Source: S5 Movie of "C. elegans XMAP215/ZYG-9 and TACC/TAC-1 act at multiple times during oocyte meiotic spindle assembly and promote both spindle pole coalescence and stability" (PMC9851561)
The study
The authors use temperature-sensitive mutants of ZYG-9 (XMAP215 family) and TAC-1 (TACC family), two partner proteins that regulate microtubule stability, and change the temperature during live imaging to ask when they are needed in oocyte meiosis, where spindles form without centrosomes.

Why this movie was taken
One zyg-9(or634ts) mutant oocyte in meiosis I is filmed inside a whole, immobilised worm, starting at the permissive 15°C and shifted to the restrictive 26°C at the stage the authors call multipolar. An orange sphere marks the upshift. GFP::TBB-2 (beta-tubulin) reports microtubules and mCherry::H2B (histone) reports chromosomes; the caption gives no colours, but teal for GFP and magenta for mCherry match another figure. Single-panel Imaris 3D view from spinning disk stacks (20 µm deep, 1 µm steps), one every 10 s, played at 10 frames per second. Scale bar 1 µm; no printed clock.

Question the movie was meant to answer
How do microtubules and chromosomes behave before and after the temperature is raised partway through spindle assembly in this mutant, and does the upshift have any visible effect?

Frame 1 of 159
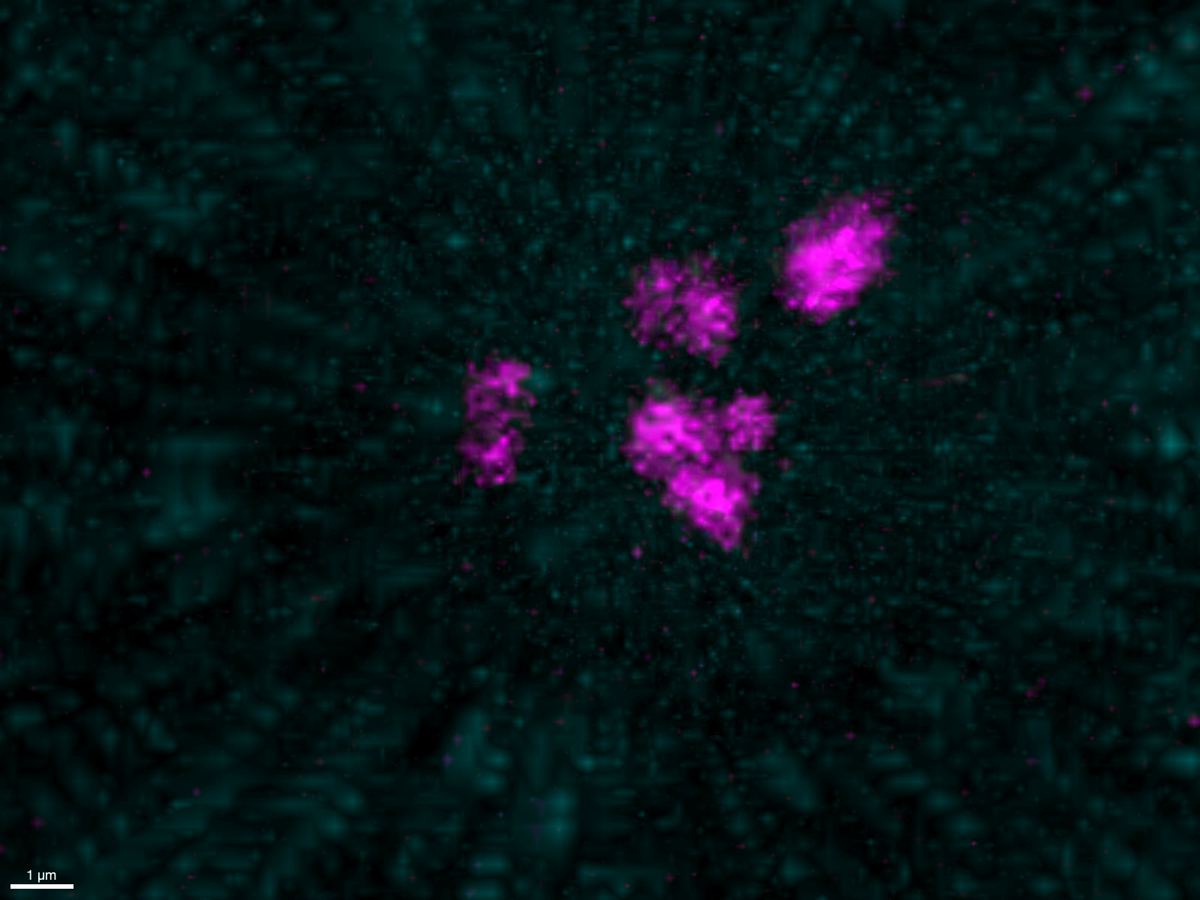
The oocyte is at, or just before, the start of spindle assembly: its chromosomes are condensed, but tubulin has not yet gathered around them. GFP::TBB-2 is only a faint, diffuse haze, without bundles, foci or a cage. mCherry::H2B marks separate compact bodies spread over roughly 7 µm, one a clump of two or three, which fits the six bivalents (paired homologues held by a crossover) of a C. elegans oocyte. That spacing suggests the bivalents still occupy the nuclear volume, around nuclear envelope breakdown, although the envelope is unlabelled and the tubulin signal shows no clear nuclear boundary.

Oocytes lack centrosomes, so no preset poles exist. In earlier work on wild type, microtubules first form a cage-like network beneath the disassembling envelope, then bundle into several small poles that coalesce into two as the bivalents congress; anaphase then sends one chromosome set to a polar body. ZYG-9, an XMAP215-family protein, works with TAC-1 to regulate microtubule stability, and in oocytes it is needed for orderly pole assembly.

No upshift marker is present, so the cell is presumably still at 15°C with ZYG-9 largely functional. Inactivating it at the multipolar stage will test whether it is still needed once early poles have formed.

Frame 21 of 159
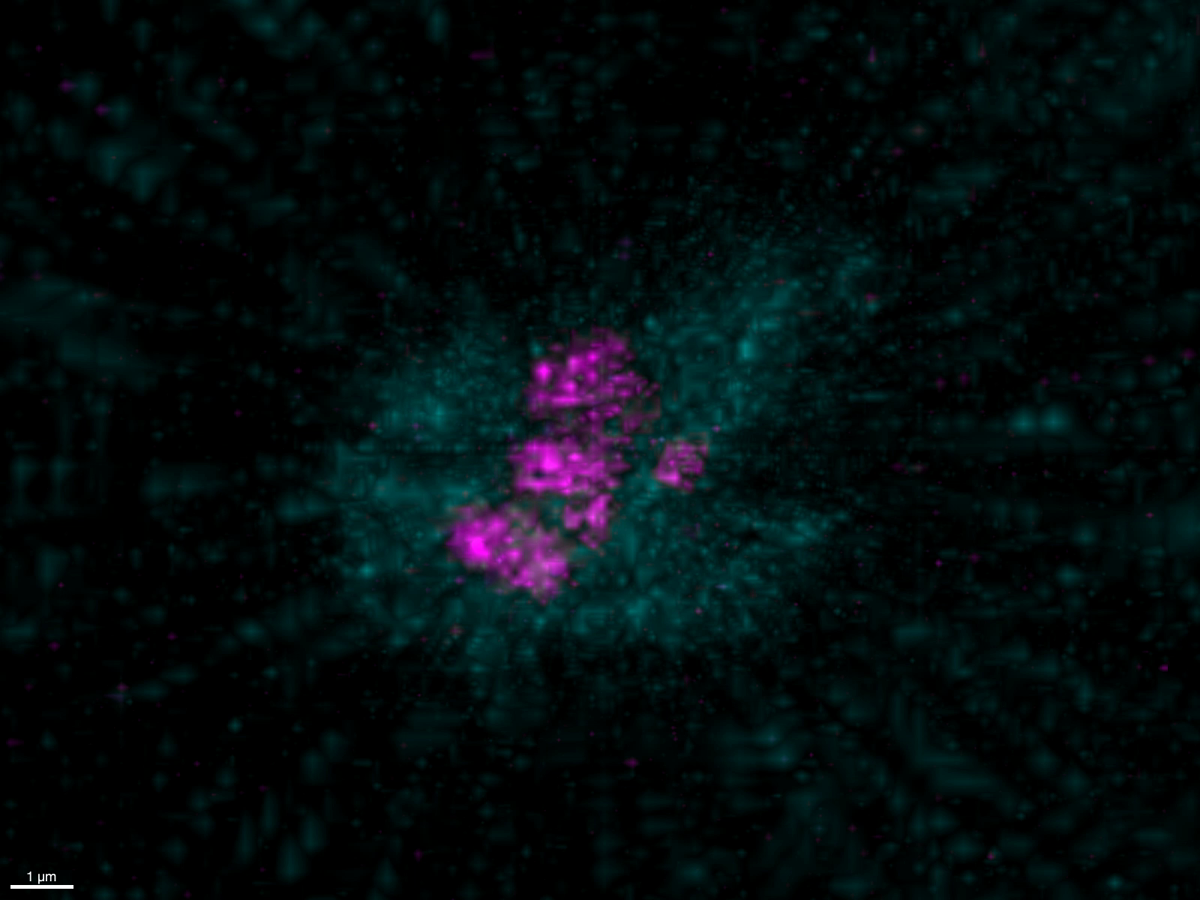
The oocyte has begun assembling its spindle: microtubules are forming a cage around the bivalents, which are being drawn together. Over about 200 s, GFP::TBB-2 went from haze to a faint patch beside the chromosomes, then to bands curving around their outer side, and finally to a broad, loose shell about 8 µm across. Tubulin thus gathers first at the periphery rather than on the chromatin, as expected if microtubules assemble along the inside of the disassembling nuclear envelope. This supports the earlier placement near envelope breakdown.

The bivalents' spread has shrunk from about 7 to 4–5 µm, mostly late in the interval and after the bands appeared. Probably the collapsing envelope and contracting cage crowd them inward, though a changed viewing angle could account for some of this.

The tubulin is uneven but not yet focused into poles, so this is the cage stage, before multipolar. No upshift marker has appeared, so this assembly presumably reflects ZYG-9 activity at 15°C.

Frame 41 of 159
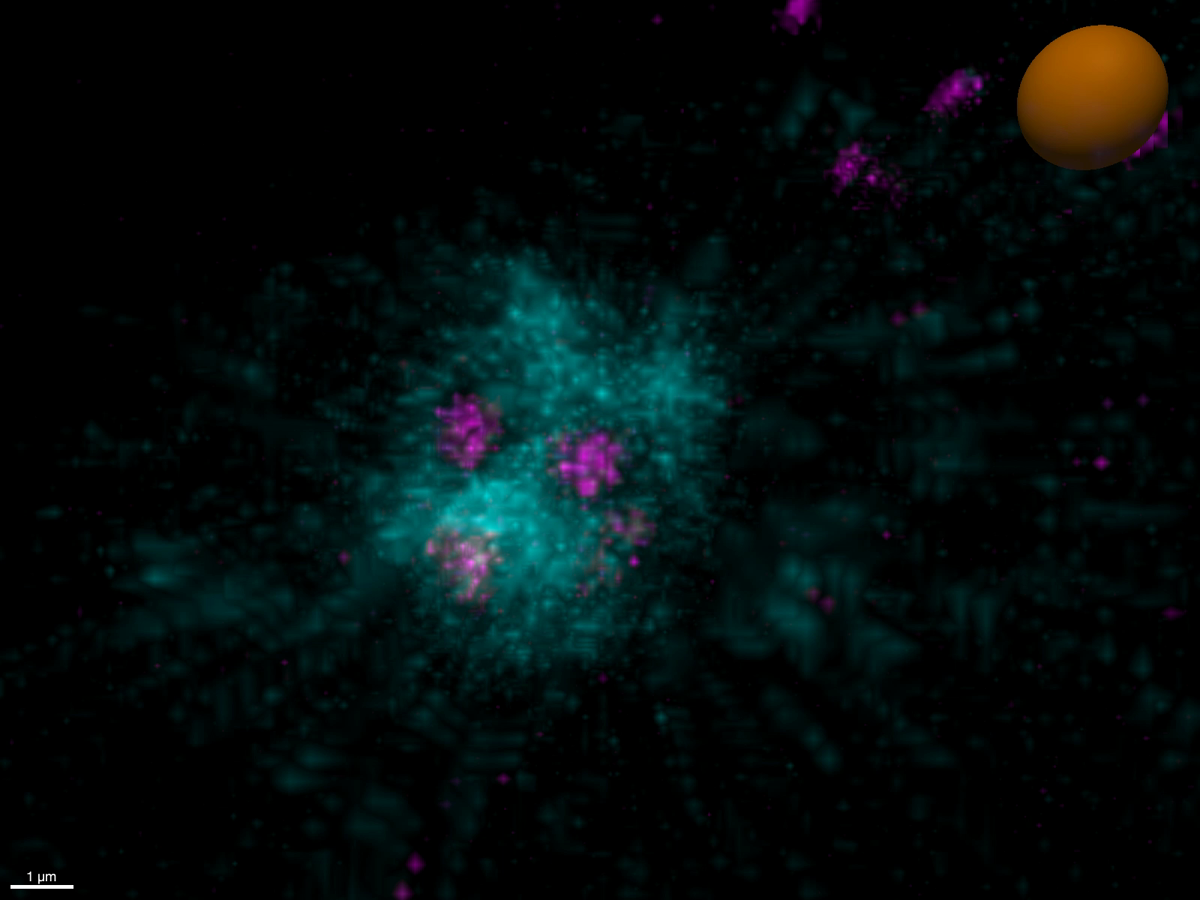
After the upshift, the oocyte gathers its loose cage into several microtubule masses, but they do not settle into two poles. The marker appears within about 30 s of the previous note, when tubulin was still a diffuse shell, so the authors' multipolar stage starts close to what I called the cage stage. By about 70–100 s, GFP::TBB-2 has concentrated on opposite sides of the bivalents. These masses then split and regroup: a large one flanked by two smaller lobes becomes a broader, dimmer array partly over the chromosomes.

The bivalents now appear as separate bodies across 3–4 µm, without a metaphase plate, so balanced forces have probably not yet been established. The shifting foci could reflect poorly stabilised poles as ZYG-9 fails, but early wild-type poles are also dynamic and warming speeds meiosis, so a mutant effect is not yet clear.

Compact histone bodies appearing well outside the spindle are probably sperm or other neighbouring nuclei, as the oocyte moves within the worm.

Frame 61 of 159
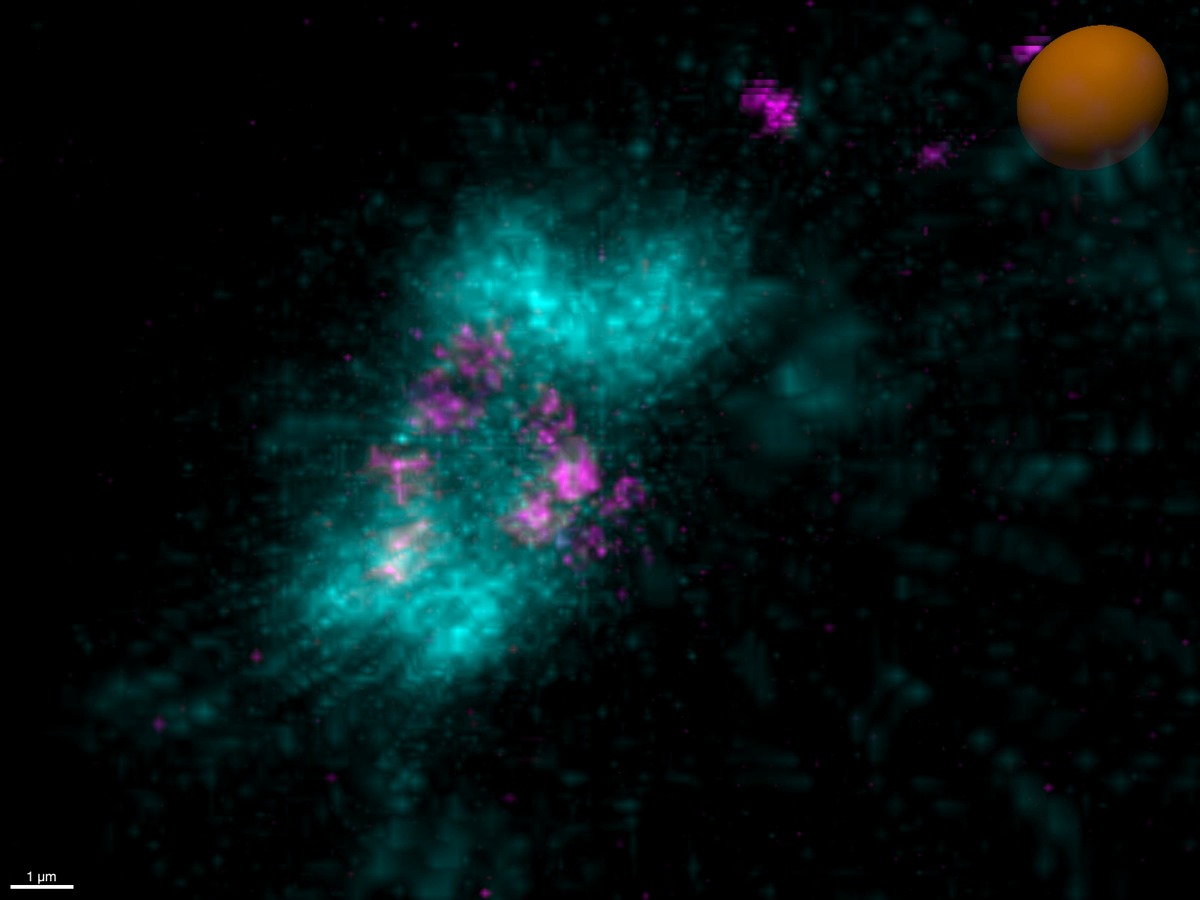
The oocyte's poles fuse, split apart and then begin to fuse again several minutes after the upshift, so its progress from three poles toward two is unstable. In the first minute the two lobes of GFP::TBB-2 opposite the larger mass ran together into one bright focus, and for about 20 s the spindle looked two-ended, with foci about 5 µm apart. Within another 10–20 s a second lobe reappeared beside that focus, strengthened until it matched it and moved out to about 5 µm, giving a Y-shaped array with three poles. In the last 30 s the pair closed to roughly 2 µm, with a bridge of tubulin between them, probably through motors and crosslinkers drawing bundles together.

Rotation could briefly hide a lobe, but neighbouring histone bodies shifted only about 1 µm as it vanished and returned, so true fusion and splitting are likelier. Pole foci also fuse and break apart after ZYG-9 knockdown, whereas early foci in control oocytes associate stably (PMC7328010). The upshift has not stopped tubulin from accumulating or focusing; weakened ZYG-9 more probably leaves merged poles unable to hold together.

The bivalents, several now two-lobed, remain spread over about 4 µm between the poles without a metaphase plate. Probably they are attached to microtubules but have not yet congressed. Whether the new merger holds is the next test.

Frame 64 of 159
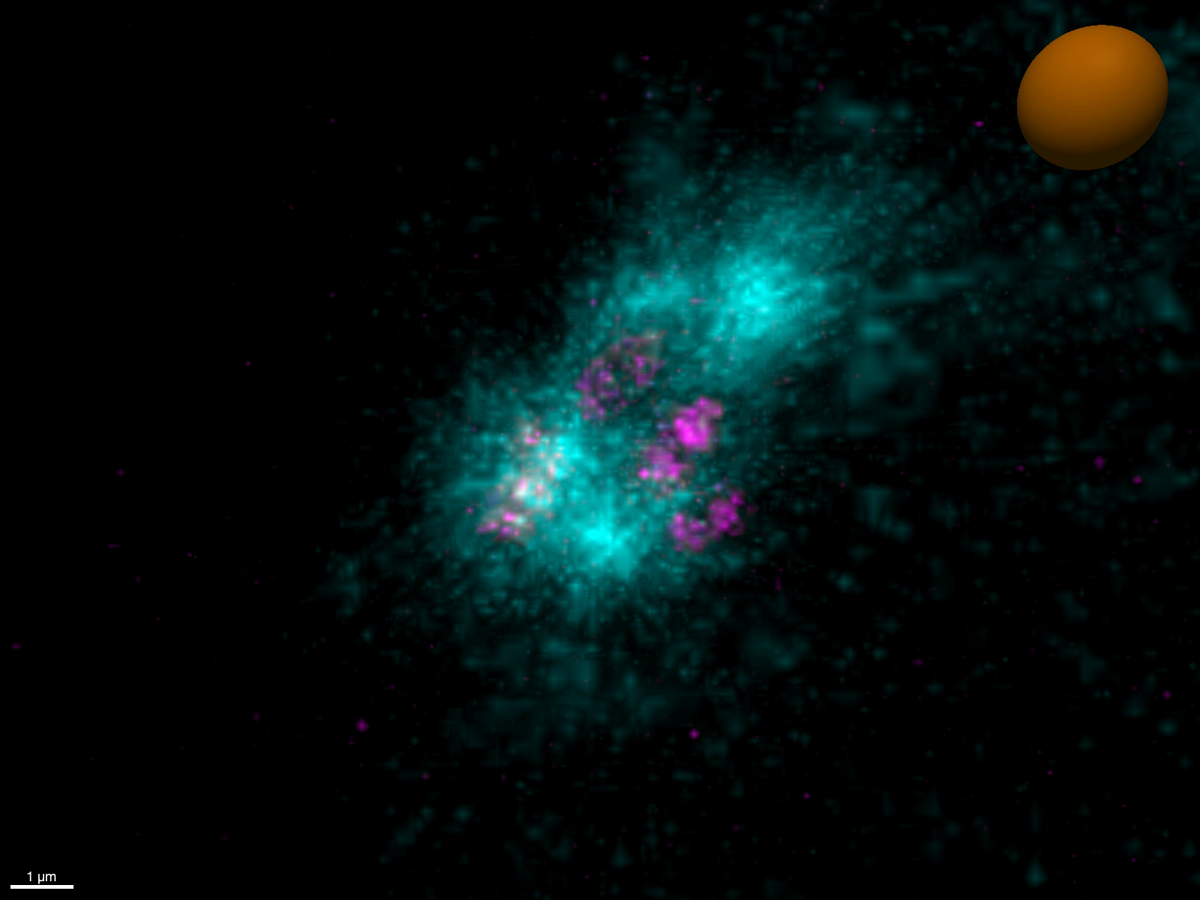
The oocyte is still consolidating its poles, and the merger seen in the last note has held for another 30 s. The two bridged lobes of GFP::TBB-2 drew slightly closer, from a little over 2 µm to under 2 µm, and one became the dominant focus while the other faded to a shoulder. Microtubules are probably being pulled into the stronger pole, although rotation could foreshorten the gap. The opposite pole is less settled: its broad mass now contains two foci, one overlapping bivalents. The poles also lie about 1 µm closer together, but the oocyte shifted during this interval, so spindle shortening is uncertain.

The bivalents remain about 4 µm apart without a plate. Several are clearly two-lobed, their lobes roughly along the pole-to-pole axis, which would fit homologues beginning to face opposite poles. So far the upshift has not blocked coalescence at one end; whether both poles become stable remains open.

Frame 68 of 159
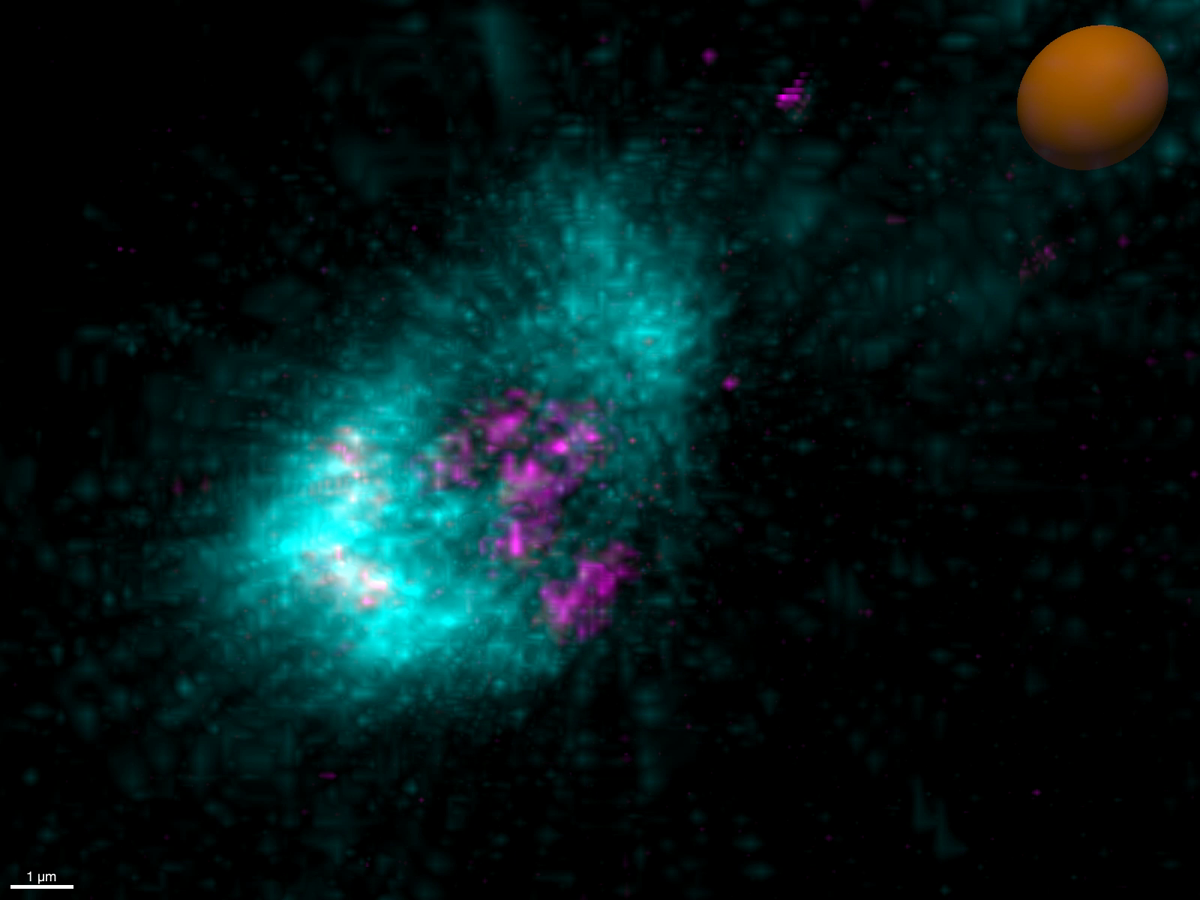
The oocyte now has one fairly coherent pole and one still unresolved. At the coalescing end, the faint shoulder of GFP::TBB-2 had faded into a single focus by about 30 s, consistent with its microtubules being absorbed into the stronger pole. At the opposite end, the two foci blended into a continuous band, then a compact focus reappeared nearly 2 µm from the mass over the bivalents. Crosslinking there probably joins bundles without yet holding them at one point. This could reflect weakened ZYG-9 function, but normal pole maturation could look similar.

The poles stayed about 4.5 µm apart for the first 30 s, so the shortening suspected earlier was probably not real. In the last 10 s the whole spindle suddenly looks larger and more diffuse, chromosomes included, so movement or a changed view is likelier than elongation or pole breakdown.

The bivalents remain two-lobed and dispersed, with some embedded in the unsettled pole, so congression has not visibly advanced.

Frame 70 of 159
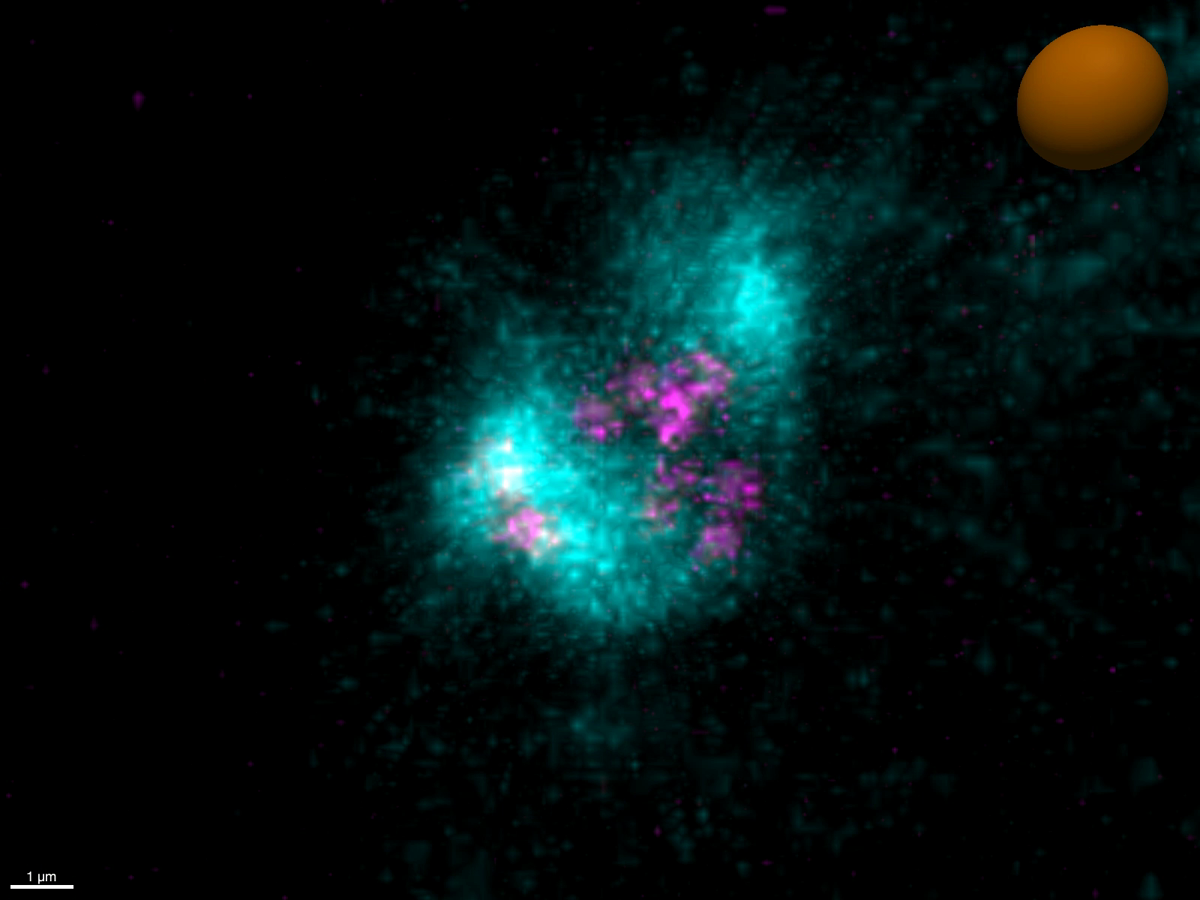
The spindle has kept its organisation: one coherent pole faces a broad, unresolved one. Over these 20 s the poles returned from an apparent 6 µm apart to just under 5 µm, and the chromosome array shrank with them. This supports last note's view that the sudden enlargement came from movement or a changed view, not elongation. GFP::TBB-2 at the coherent end likewise went from haze to an elongated band to a compact focus, so that pole probably never came apart.

At the other end, the secondary focus has not persisted. Microtubules form a crescent, brightest over the embedded chromosomes and trailing off into a diffuse arm along one side. Bundles there remain connected but are not drawn to a point, which could reflect weakened ZYG-9 function or just unfinished coalescence.

The bivalents still span nearly 4 µm, some near the coherent pole and at least one within the opposite mass, so no plate is forming yet.

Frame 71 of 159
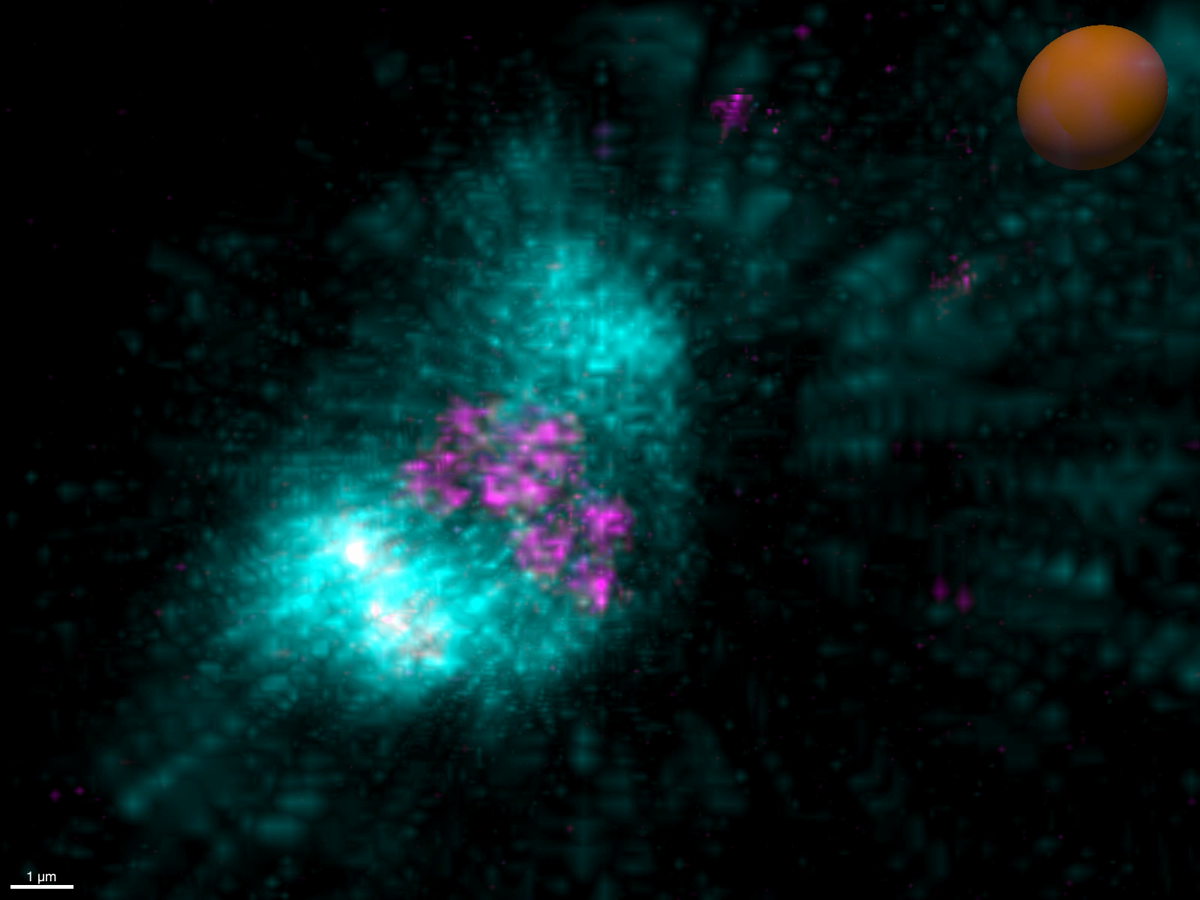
The oocyte has moved about 2.5 µm within the worm in 10 s, carrying the spindle with it, and the spindle's organisation is essentially unchanged. Both poles and the bivalents shifted together and the array looks enlarged and hazier again, as in the earlier sudden enlargement, so the rise in pole separation from just under 5 to a little over 5 µm is not good evidence of elongation. The coherent pole's GFP::TBB-2 has spread into a dim fan while the opposite mass has brightened. A change this abrupt, coinciding with movement, more likely reflects a new depth or viewing angle than microtubules leaving one pole for the other.

The unresolved pole still lacks a single focus: two bright regions about 1 µm apart lie within one broad mass, so its bundles probably remain connected but not fully gathered. One overlaps histone signal, consistent with a bivalent still embedded there. The other bivalents lie between the poles in an irregular group, not a plate.

